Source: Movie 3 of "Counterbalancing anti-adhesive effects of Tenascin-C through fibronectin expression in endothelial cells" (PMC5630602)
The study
The authors culture vascular endothelial cells on surfaces coated with the matrix proteins tenascin-C (TNC) or fibronectin (FN), and test how these proteins affect adhesion, spreading, movement, cell-cell contacts and matrix assembly.

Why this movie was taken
It is one of three matching time-lapse movies of sparsely plated human umbilical vein endothelial cells (HUVECs), on a non-coated dish (Movie 1), on TNC (Movie 2) and on plasma fibronectin (pFN; this movie). It serves as a comparison substrate for TNC. Single-panel phase contrast, 10x air objective; no fluorescent marker, no genetic change or drug stated. Images every 5 min, said to start from cell seeding and run 24 h; the file has 210 frames, which at 5 min would be about 17.5 h, so the exact time span is unsure. No clock or scale bar is visible in the first and last frames. The pFN coating concentration for this movie is not stated (1 to 10 µg/ml elsewhere in the paper).

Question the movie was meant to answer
How do HUVECs attach, change shape, move and contact each other over time on a pFN-coated surface?

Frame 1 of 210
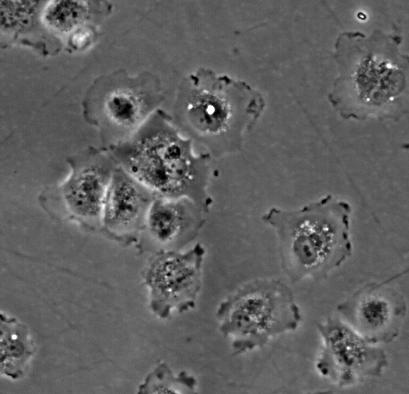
These are endothelial cells from the human umbilical vein, which normally line the vessel as a flat, sealed monolayer. Plated sparsely, they must rebuild that sheet. From other work, fibronectin's RGD site engages integrins α5β1 and αvβ3, which cluster into adhesions and, through Rac-driven actin polymerisation, push out lamellipodia, while actomyosin pulls on the same adhesions to move the cell. Where cells meet, VE-cadherin can form junctions. The movie asks how plasma fibronectin supports these steps, as a comparison for tenascin-C.

The cells have already attached and spread: most have a thin, broad lamella around a thicker, granule-rich centre holding the nucleus and organelles. Either they spread quickly on fibronectin before the first image, or filming began some time after plating. The matched TNC movie opens with round cells, so fast spreading here is plausible, but only if the three movies share a starting time. Phase-dark, scalloped patches line many free edges, probably ruffles where lamellipodia fold upward. Several isolated cells carry them on more than one side, suggesting that many have not settled on a single front. Near the centre, several cells already abut in a small island, with bright, fairly straight borders between some neighbours and ruffles mainly on outward-facing edges. Phase contrast cannot show whether those borders contain mature junctions, and one frame cannot show movement.

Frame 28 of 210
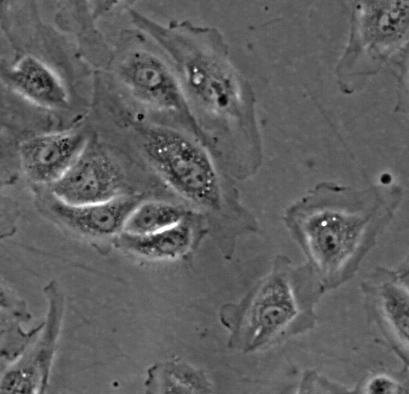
The cells are shifting from radial spreading to elongated shapes and gathering into a larger sheet, over about 2¼ h if frames are 5 min apart. By roughly 45 min several discoid cells have drawn out, and dark ruffles, earlier scattered around their edges, have become sparser. Rac activity is probably becoming restricted to fewer edges while actomyosin pulls in the sides. Nuclei and nucleoli are now clearer in many cells, which suggests flatter cell bodies.

The island grows mainly by recruitment: the cell below it crawls up and docks early, and others arrive later from the left. Its granule-rich cell lengthens and lies parallel to its two upper neighbours. The bright borders fade, then reappear as neighbours shift, so they probably mark steep, tightly apposed cell sides and are a poor readout of junction maturity. Cells inside the island still rearrange, so contact has not locked them in place. The two cells to the right of the island touch, partly separate and touch again, suggesting weak, reversible adhesion.

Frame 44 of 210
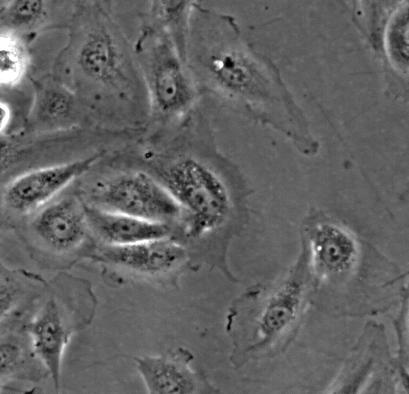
The cells now proliferate as well as migrate: the sheet's upper-left neighbour divides. It draws in its lamella, rounds up by frame 36 with its chromosomes aligned in a dark central bar, and about 15 min later two daughters sit either side of a bright border parallel to that bar. Within another 10 min they are flattening. The fast respreading suggests that adhesions or retraction fibres stayed attached to the substrate. The cell right of it also thickens, but keeps its nucleus and nucleolus and later elongates, so that was contraction, not mitosis. Very bright, rounded material at the left edge in the last frame could be another division or a dying cell.

Inside the island, cells slide into a stack of elongated, parallel bodies, while the granule-rich cell fans a lamella into open space. The upper-right cell first broadens, then draws out toward a ruffled tip. The pair on the right stays joined while its upper cell changes front, so that contact is more durable than I suggested.

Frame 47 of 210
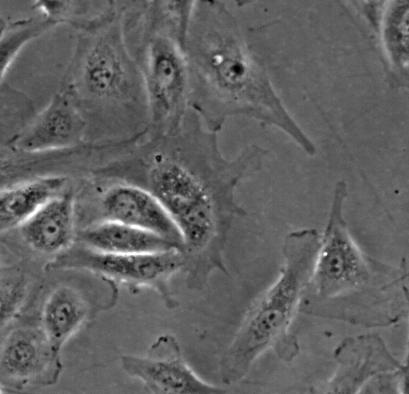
The cells are remodelling their edges from broad ruffling fronts to narrower, anchored processes, all within about 15 min. The granule-rich cell's smooth lamella breaks into points with concave arcs between them. One point advances, but the arcs suggest actomyosin tension pulling the membrane in between fixed adhesions. The upper-right cell's tip stays put, loses its ruffle and tapers as its sides draw in, so that former front may be turning into a tail. In the right-hand pair, the lower cell loses its outer ruffles and elongates, while the upper cell pushes out a tapered process; they stay in contact throughout.

Within the island, the stacked cells keep their bright mutual borders, while the lowest extends processes along and away from the stack.

The bright rounded material at the left edge shifts and disappears without leaving a respreading pair, so it was more likely a loose or dying cell than another division.

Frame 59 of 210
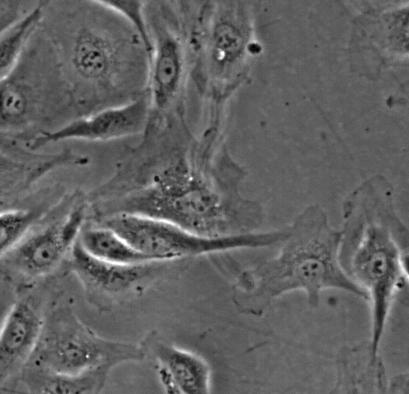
The cells are switching between tail and front, and through this the island gains a bridge to the right-hand pair, over about an hour. The upper-right cell's tapered tip did behave as a tail, retracting within 10 min, but ruffles soon return to that side, and a lamella extends downward to the granule-rich cell's upper edge around frame 57, pulling back by 58. The striated strands lying across the granule-rich cell by now reach well past it and were absent one frame earlier. That is too fast for lamellipodial growth, so they are probably loose material drifting over the cells. Likewise, the pair's lower cell draws out a thin tail, loses it between frames 53 and 55, then spreads a lamella on the same side. Release of rear adhesions probably lowers membrane tension and frees actin and membrane for new protrusion, as in retraction-induced spreading of fibroblasts.

From about frame 53, the uppermost stacked cell extends a long process that reaches the pair's lower cell by now. Meanwhile its middle neighbour shortens and the lowest cell fans outward, so close packing still permits independent shape changes. Whether the new contact carries VE-cadherin or is only overlap is not resolved.

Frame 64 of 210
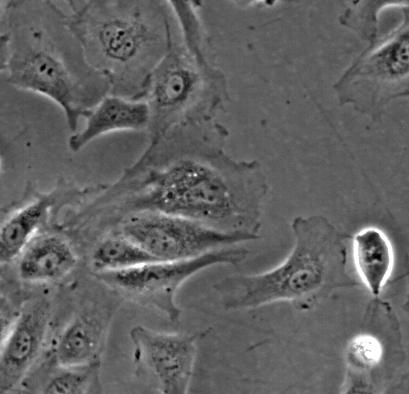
The right-hand pair's upper cell is probably entering mitosis, while the island's new contacts prove short-lived. That cell keeps a clear nucleus and nucleolus to frame 61; then the nucleus loses definition and by now the bright-edged, rounded body holds dark, irregular central material, probably condensing chromosomes. Rounding fits loss of focal adhesions and a stiffening actomyosin cortex. Fine threads, probably retraction fibres, still tether it, and its partner's process has thinned to a strand. Division itself has not occurred.

The bridge lasted only minutes: it is lost by frame 61 as the process tip withdraws and the partner's body shifts and reshapes, so it was weak contact or overlap. Meanwhile the upper-right cell draws in its lower edge by frame 60 and leaves upward. The strands across the island are gone at once, with no visible pull on the cells they crossed, which supports loose material. The lowest stacked cell now extends alongside its neighbour.

The very bright round body below the mitotic cell appears abruptly, so it is more likely a loose cell drifting in than another division.

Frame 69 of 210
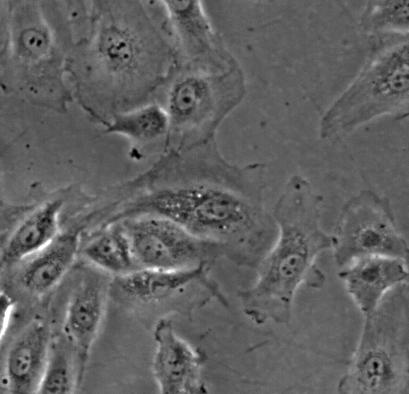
The right-hand pair's upper cell does divide, confirming mitosis. Its chromosomes, still irregular at frame 64, align into a bar by frame 65 and remain central at 66; by 67 two chromatin masses occupy two lobes, so anaphase and most of furrowing fit within one frame interval, about 5 min, driven by spindle forces and a RhoA-activated actomyosin ring. The daughters separate along the mother's tapered, tethered axis. This fits known orientation of spindles by adhesions and retraction fibres [PMC7521479], though one division cannot show cause. By now both have flattened and spread sideways, the upper with a broad lamella, as integrin adhesions probably rebuild on the fibronectin; a bright border remains between them, and abscission is not resolved.

Their former partner thins and loses its island-facing tail by frame 67, respreads and lengthens parallel to the division axis, now touching the upper daughter with a short process. On its other side the granule-rich cell's broad lamella reaches it, possibly a new island contact. The bright round body was gone by frame 65, supporting a loose cell.

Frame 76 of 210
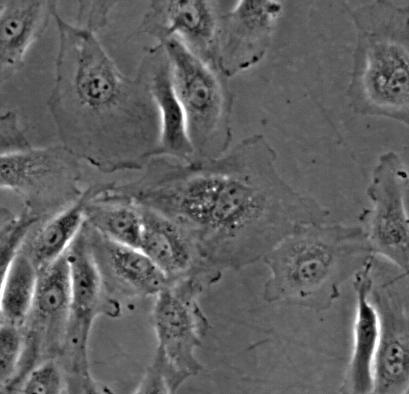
The sheet is closing in around the granule-rich cell, which probably now links most of its neighbours. Its rear process, wedged between the left-hand cells, tightens into a thin strand by frame 74 and has withdrawn from between them by 75. Its lamella meanwhile widens away from the island, as expected when Rac-driven actin assembly dominates the front and actomyosin detaches the rear. Its contact with the daughters' former partner lasts through the interval, about 35 min, so it is more durable than the earlier bridge, though overlap and a cadherin junction look alike here. From above, a large ruffling cell advances to its edge, while a smaller cell beside it narrows against its neighbour.

The sister cells move apart: the upper stays broad, while the lower becomes a thick spindle by frame 73 and slides along another cell, trailing a thin strand at 75. That may be a tail; an intercellular bridge is not resolved.

At the left edge a partly visible cell thickens, is bright and lobed at frames 71 to 72, and gives way to two flattening bodies by 73. This is probably another division, although no chromosomes are visible.

The stack's lowest cell tilts and loses much of its fan, as a cell from below docks beside it.

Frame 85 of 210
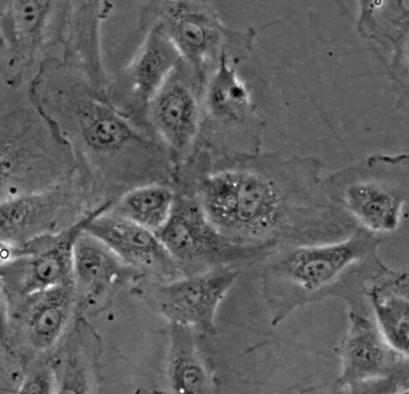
The sheet is filling in around the granule-rich cell, and contact is redirecting fronts toward free space. The large cell above loses its ruffles within about 15 min of meeting the granule-rich cell, and by now a dark ruffling edge lines its opposite side. This resembles contact inhibition of locomotion, where contact lowers Rac activity locally and RhoA-driven contraction helps turn the cell, though these molecules are not visible here. A cell from the top crawls down to the granule-rich cell's upper edge, its rear shrinking into a dark stub. From the right, the upper daughter probably joins the granule-rich lamella while ruffling on its free upper edge.

The narrowed cells were only temporarily compact: the small upper one retracts its lower tail by frame 83 and widens, and the lower daughter flattens between frames 79 and 83.

In the lower-left group, one elongated cell shortens between frames 79 and 81 and broadens into the gap beside the stack. From the stack itself, a process advances beneath the granule-rich cell toward the daughters' former partner.

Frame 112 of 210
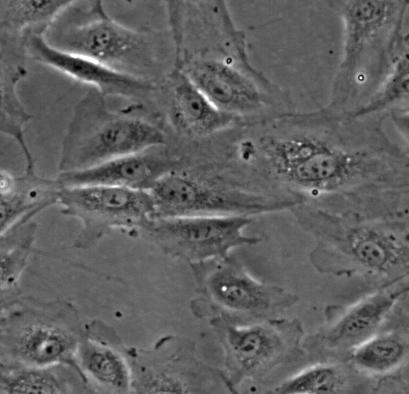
The island is reordering into a stack of parallel, elongated cells, and its edges are not simply closing. Over about 2¼ h the cell from the top squeezes below its narrow neighbours, crosses the granule-rich cell's rear, and by frame 107 settles on the stack. The dark "stub" I read as its shrinking rear separates and stays behind, so it was probably attached debris or shed material. The compact oval cell below it elongates only after frame 103, alongside this arrival. The lowest cell draws in its ragged free edge and aligns too. Shared actomyosin tension and mutual guidance could both explain the alignment.

The large, formerly ruffling cell leaves upward, trailing a tail toward the island at frame 94, which supports contact-induced repolarisation. The lower-left group also withdraws, widening the gap beneath the stack, while a cell from below climbs to touch it. The granule-rich cell keeps its contacts as its nucleus shifts ahead of its granules.

At the right edge another cell divides. It has rounded by frame 86, its chromosomes form a dark bar at 87 and 88, two lobes stand side by side at 89, and the daughters are flattening by 91, so proliferation continues alongside migration.

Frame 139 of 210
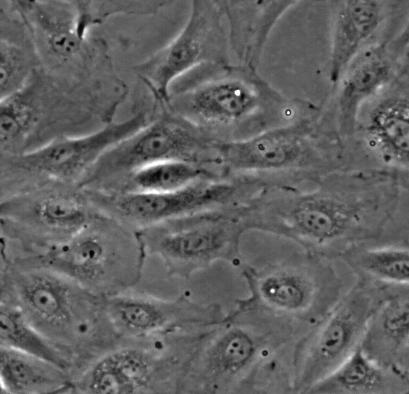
The sheet is becoming more continuous while its members still trade places, over about 2¼ h. The granule-rich cell, which I described as keeping its contacts, now leaves the stack. Its rear is drawn to a taper by frame 125, then it makes its largest forward step by 130, as expected when rear adhesions release under actomyosin tension. The dark debris travels with its rear, so it is probably stuck to that cell. The bright-nucleated cell from above moves into the vacated space and flattens there.

The oval cell slides down onto the stack from frame 121. The cell beneath it thickens into a compact lens by 130, probably losing spread area as neighbours compete for substrate. It keeps nucleoli throughout, so this is not mitosis.

Below, the lower cell loses its touch with the stack by 121, but the gap then shrinks as cells to its left and below advance ruffling lamellae. With no division evident here, this filling looks driven mainly by migration and spreading, though a quick mitosis could be missed.

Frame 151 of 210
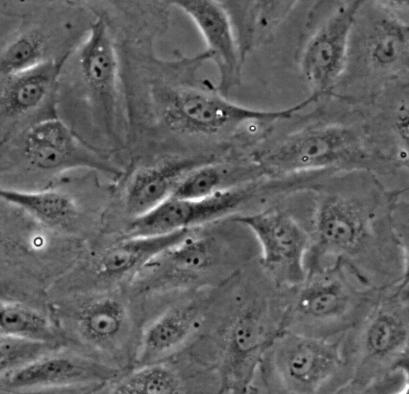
The cells are filling the gap beneath the stack by exchanging places, over about an hour. The stack's lower neighbour pulls away to the right from frame 141, leaving concave, bright edges that suggest contractile tension. Two cells from the left follow: one occupies the vacated site, while the other lengthens against the stack by now. Both keep recognisable nuclei and nucleoli, supporting migration rather than division as the source of this filling.

At the stack's left, the spindle cell moves outward and draws out a tail that shortens to a stub by 143 and is gone by 145, probably as rear adhesions release. The upper-left cell's lamella then extends toward the stack. The compact lens cell flattens somewhat, so its thickening was reversible.

Closure remains local: the bright-granule cell drifts left while its opposite end tapers from 147, forming a taut arc along open space.

A cell at the left looks rounded and granular at 143, but a flattened cell with one clear nucleus is there by 145, more consistent with transient contraction or overlying material than mitosis.

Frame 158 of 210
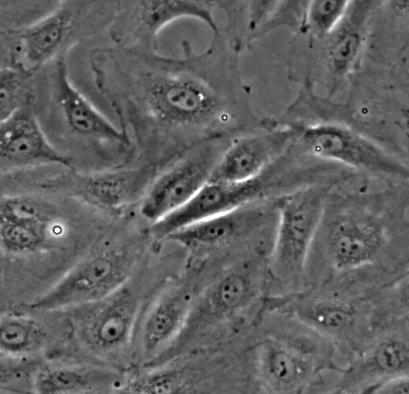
The bright-granule cell completes another pull-and-release step. Its taut tail is gone by about frame 153, and the cell then flattens while its ruffled lamella advances leftward. Rear-adhesion release probably frees tension and membrane for that protrusion. From about frame 155 the upper-left cell draws in its facing side and narrows to a spindle, undoing its earlier spread. Contact-triggered contraction is one explanation, though this timing cannot show which cell acted first.

The stack tightens. The lens cell slides rightward, while its left-hand and lower neighbours lengthen along a straight bright border. The cell that filled the gap aligns beneath them; its companion slips away and elongates below. The left spindle cell, which I described as moving outward, turns back and flattens toward the stack.

On the right, the bright-nucleated cell thickens and elongates from frame 155. Its nucleus stays clear, favouring contraction over mitosis. The lower neighbour's concave edges relax at once, then return as straight borders, so that contraction was reversible.

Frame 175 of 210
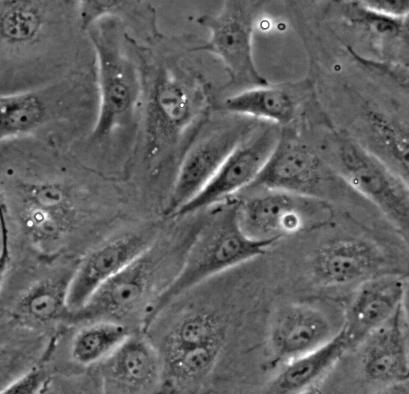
The stack keeps its parallel order while its members change, over about 1½ h, so contact here still permits sliding and replacement. The lens cell leaves upward and flattens with a free lamella by frame 167, then narrows again. The left spindle cell docks: compact at 167, it lies elongated against its neighbour by 169, consistent with crowding and guidance by adjacent cells.

Below, the cell with straight borders narrows into a slanted spindle by 164. As a cell to its left withdraws, it slides under the stack and stretches a long process into that space, again closing by migration. The gap-filler above it now has a curved, bright edge, probably from contraction.

The upper-left cell's retreat also reverses. It sheds its tail by 167, then pushes a broad ruffled lamella toward the bright-granule cell, whose own lamella gives way as it narrows. Release-driven respreading plus contact inhibition could explain this exchange. The right-hand bright-nucleated cell flattens by 164 and lengthens again without dividing, supporting contraction. Cell-free space persists above.

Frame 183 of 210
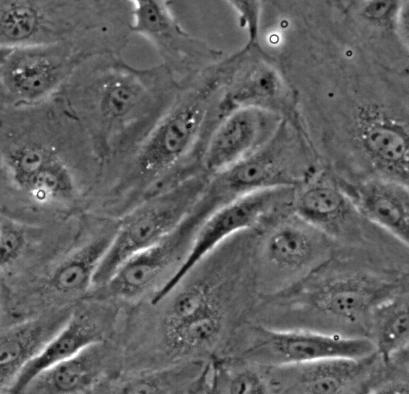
The cells are trading spread area beneath the stack. The gap-filler's curved, bright edge relaxes by about frame 176, consistent with reversible contraction. The cell then sends a broad, thin lamella into the open area and its nucleus follows, probably through Rac-driven protrusion on integrin adhesions. As it advances, the slanted spindle loses the process facing it by 179, lengthens upward along the stack and thickens into a crescent, with its lower tail dark and narrow. Contact-induced retraction or the cell's own actomyosin tension could explain this; its nucleus stays clear, so this is not mitosis.

At lower right, a cell still spreading a lamella at frame 180 has collapsed to a bright-edged spindle by 182, so retraction here is faster than spreading.

The stack's upper flank also aligns: its granular neighbour elongates parallel to it, while one inner cell rounds to an oval. Above, a cell withdraws to a thin strand still touching the stack's tip, and open space remains. The bright round bodies jump between positions, so they are loose cells.

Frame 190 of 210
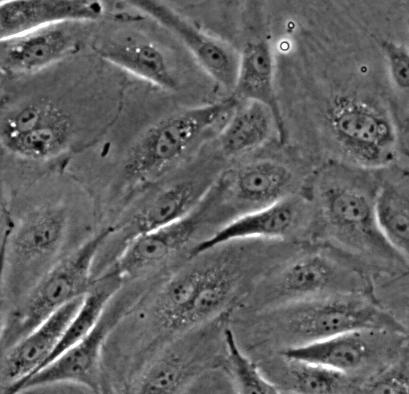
The cells keep redistributing by pulling in their rears while neighbours hold the ground around them. The crescent cell's dark tail shortens slowly to frame 187, then faster, while its nucleus moves right. This fits progressive weakening of integrin adhesions under actomyosin tension and makes the cell a migrating one with a trailing rear. No clear gap opens behind it, as a broad cell occupies the area below. That cell's two nuclei stay together in one granular region without a visible border, so it is probably binucleate.

The lower-right spindle makes a similar move: its left end thins by 187, then withdraws as its body shifts right. In the lower-left group, cells narrow into a tighter parallel bundle.

Above, the thin strand to the stack's tip is lost by 185 and the apex cell compacts, then lengthens upward. A cell from above elongates down to meet it by now, renewing contact there, though junction formation cannot be seen. I see no clear division.

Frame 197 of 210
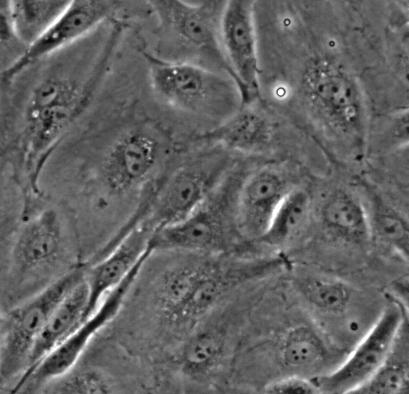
The cells still divide in the crowded sheet, while others finish rear release and re-polarise, over about 35 min. A cell at the upper-left edge has thickened, and its chromosomes form a dark bar from frame 191. The set separates into two by 194, a bright border lies between two daughters by 195, and they are moving apart by 197. The part in view stays spindle-shaped as the plate forms, so neighbours probably limit its rounding without preventing mitosis.

The crescent cell's tail, still present at frame 193, is gone by 195. Its body then compacts against the oval neighbour, with no lasting forward protrusion so far, so detachment here did not trigger the broad respreading seen earlier. The lower-right spindle shortens into a flat oval by 193, then elongates along a new diagonal, as actomyosin contraction followed by new adhesions could explain.

The lower-left bundle now reaches the stack. One cell slides up between its neighbours, its nucleus advancing with it, while the outermost narrows into a long spindle whose tip meets the stack by 197. A narrow gap opens between these two, so alignment does not ensure a seal.

Above, the stack's granular upper cell loses its process to the apex and flattens, while a neighbour spreads toward that junction. The very bright round body at 195 and 196 is probably a loose cell.

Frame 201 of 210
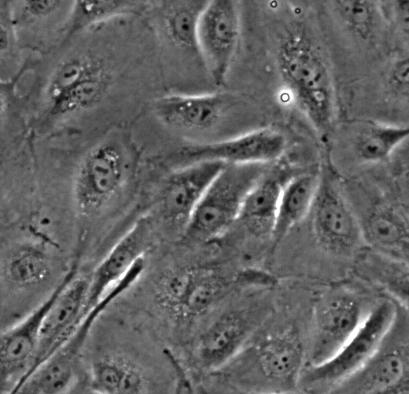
The stack's members are narrowing together into a tight parallel set while contacts at its margins come apart, within about 20 min. The apex cell, flat and granular at frame 197, thickens and by 199 has become a spindle lying across the stack's upper ends. Over the same frames, the tail of the cell above loses its hold there and pulls back, so that renewed contact was again short-lived. Actomyosin contraction after loss of that anchorage could explain the apex cell's turn, though the two changes overlap in time. Beneath it, the oval cell also narrows, and the crescent cell, recently compacted, lengthens downward beside it; bright borders again mark steep sides.

The lower-left spindle's tip lets go of the stack by 200 and ends bluntly, so its docking was transient too. The binucleate cell's dark edge fades by 200, then a fresh dark fold, probably a ruffle, appears slightly farther back. At upper left, a granular cell sheds its lower tail and flattens broadly, another probable rear-release respreading. I see no division.

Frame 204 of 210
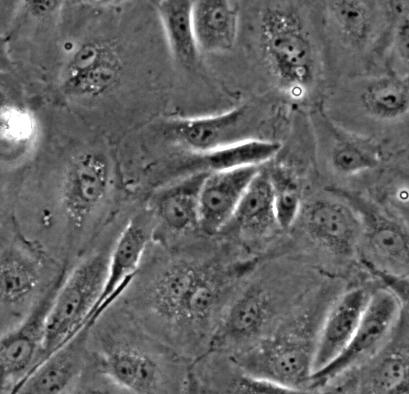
The stack's cells keep contracting side to side while another cell aligns with them, all within about 15 min. The apex spindle narrows and darkens between steep, bright edges, its blunt right end drawing to a point by frame 204. The cell above lengthens parallel and closes on it, consistent with guidance along neighbours. The crescent cell's downward lengthening was brief: it is now a small lens, probably through contraction and crowding, with its nucleus still visible.

Other cells release their rears. The large granular cell at upper right moves away from the stack, its lower tail shortening steadily as a dark speck follows. At the top, one cell's tail is gone by 203 while its left neighbour elongates into a spindle beside it. On the right, a taut process detaches by 203 and its cell shifts toward the stack.

At lower right, a flat cell narrows abruptly by 204 against its spindle neighbour, so compaction again outpaces spreading. The bright round body at the left appears only now, probably a loose cell.

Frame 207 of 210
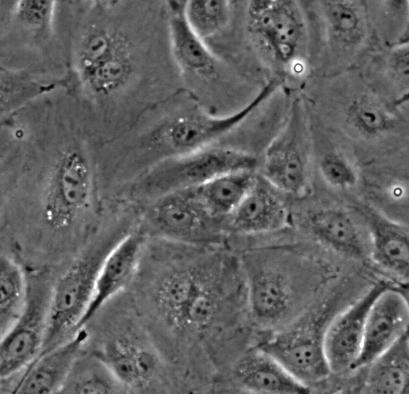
The stack is loosening as its thickened cells respread, within about 15 min. The crescent-derived lens flattens by frame 205, and its nucleus moves up toward the apex cell's right end as it sends tapered processes upward. Its oval neighbour widens toward the vacated space by 206. The apex cell also flattens, losing its steep edges and exposing its nucleus, so its contraction was reversible. Relaxed actomyosin and renewed integrin adhesion could explain this.

The cell just above the apex polarises: one process lengthens toward the upper right and narrows while its nucleus shifts left and a broad lamella expands, its border nearing the granular cell by 206. The process is probably becoming a tail, but part of it was newly extended.

The lower-left spindle's tail thickens and shortens, consistent with rear release. The cell right of the binucleate one moves upward and meets it along a straighter border, while the lower-right pair stays compact. The very bright round body is gone by 205, supporting a loose cell, and I see no division.

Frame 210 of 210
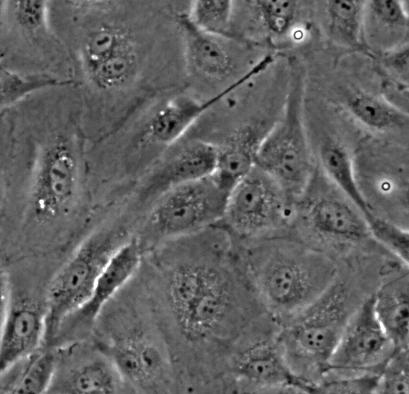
The stack's cells exchange neighbours without opening a clear gap, over about 15 min. The oval cell's left-hand neighbour climbs steadily between the apex cell and the crescent-derived cell, which has flattened at the stack's right with a tapered process reaching upward. The climber's single-nucleolus nucleus now lies between theirs, granular cytoplasm fans out above it, and a dark, narrow rear remains below. The apex cell's right end gives way as this happens, while the two cells beneath nearly close behind the migrant. Rac-driven protrusion in front, with actomyosin pulling the body through adjustable contacts, could explain this.

The long process of the cell above the apex thins into a taut, beaded strand as its nucleus moves left, which supports the tail reading; its tip still holds. The lower-left spindle withdraws its tail by frame 209. The lower-right pair flattens from frame 208, so that compaction was reversible too, while a cell right of the stack narrows into a spindle by 210.

I see no division. On this fibronectin surface the cells end crowded and extensively in contact, yet still mobile.

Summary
Endothelial cells rebuild a sheet by coupling actin-driven lamellipodia to integrin adhesions on the fibronectin coat, while actomyosin contracts the cell body and peels off the rear (mechanism from other work; no molecules are labelled). Times assume 5 min per frame; if the 210 frames really span 24 h, the interval is nearer 7 min and all times grow by about 1.4-fold. At frame 1 the cells are already spread, with ruffles around many edges. By about 2¼ h (frame 28) many have elongated and a small island recruits neighbours. Four divisions can be followed, at about 3 h (frames 34–39), 5¼–5⅔ h (64–69), 7–7½ h (86–91) and 16 h (191–196), with another probable at the left edge (67–73), so the cells still divide when crowded. Most of the visible gap filling comes from migration and spreading. Parallel stacks appear by frame 44 and re-form by about 9 h (112). Bare substrate falls from roughly half the field at frame 1 to a sixth at 112, about 6% by 11½ h (139) and almost none at the end. Cells nevertheless keep sliding, swapping neighbours, thickening and reflattening. At about 17½ h (210) they are crowded and extensively in contact, yet still mobile, so crowding did not lock them in place.

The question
The movie answers this partly. Attachment is not seen, because cells are already adherent and spread at frame 1. Shape change is clear: radial ruffling cells (1) become elongated and polarised (28, 64), then variably flat or spindle-shaped (190, 210). Movement is clear too, as repeated protrusion and rear release (73–76, 125–130, 185–195). Contacts begin as often transient touches (the bridge, 59–61), though some last (69–76), and become extensive by 139. After contact, one cell turned its front away and left (76–94). Junction maturity cannot be judged without a VE-cadherin label. In the matched movies, cells on TNC are still round at the first frame and many remain compact, with short edge projections, around frame 40. Cells on the uncoated dish are, as here, already spread at the first frame. This fits slower spreading on TNC if the movies share a starting time, but gives no clear sign that early spreading needs the fibronectin coat. Much substrate stays bare in both matched movies at frame 210, but they also began with about half as many cells in view, so near-closure here cannot be credited to fibronectin alone.

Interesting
Several flat cells appear binucleate (190, 210). One already had two nuclei in one granular region at frame 137, was partly out of view between about 149 and 164, and kept both to the end. This could reflect failed cytokinesis, fusion, or closely overlapped cells. I am fairly confident of the paired nuclei, less so of a single cytoplasm, and did not see their origin. Membrane and DNA labels with lineage tracking would test this.

Tail loss was often followed by spreading, sometimes on the same side (53–59, 151–158), though not always (195–197). Release may lower tension and free membrane and actin. I am confident of the sequence in individual cells, not of cause. Laser-cutting tails while imaging a Rac sensor and membrane tension would test it.

Crowded interphase cells thicken into lenses or spindles, then reflatten (130–151, 204–207). This could let a sheet absorb crowding without losing cells. The shape change is clear; its function is a guess. Imaging myosin, traction and VE-cadherin at controlled densities would separate contraction from neighbour pressure.

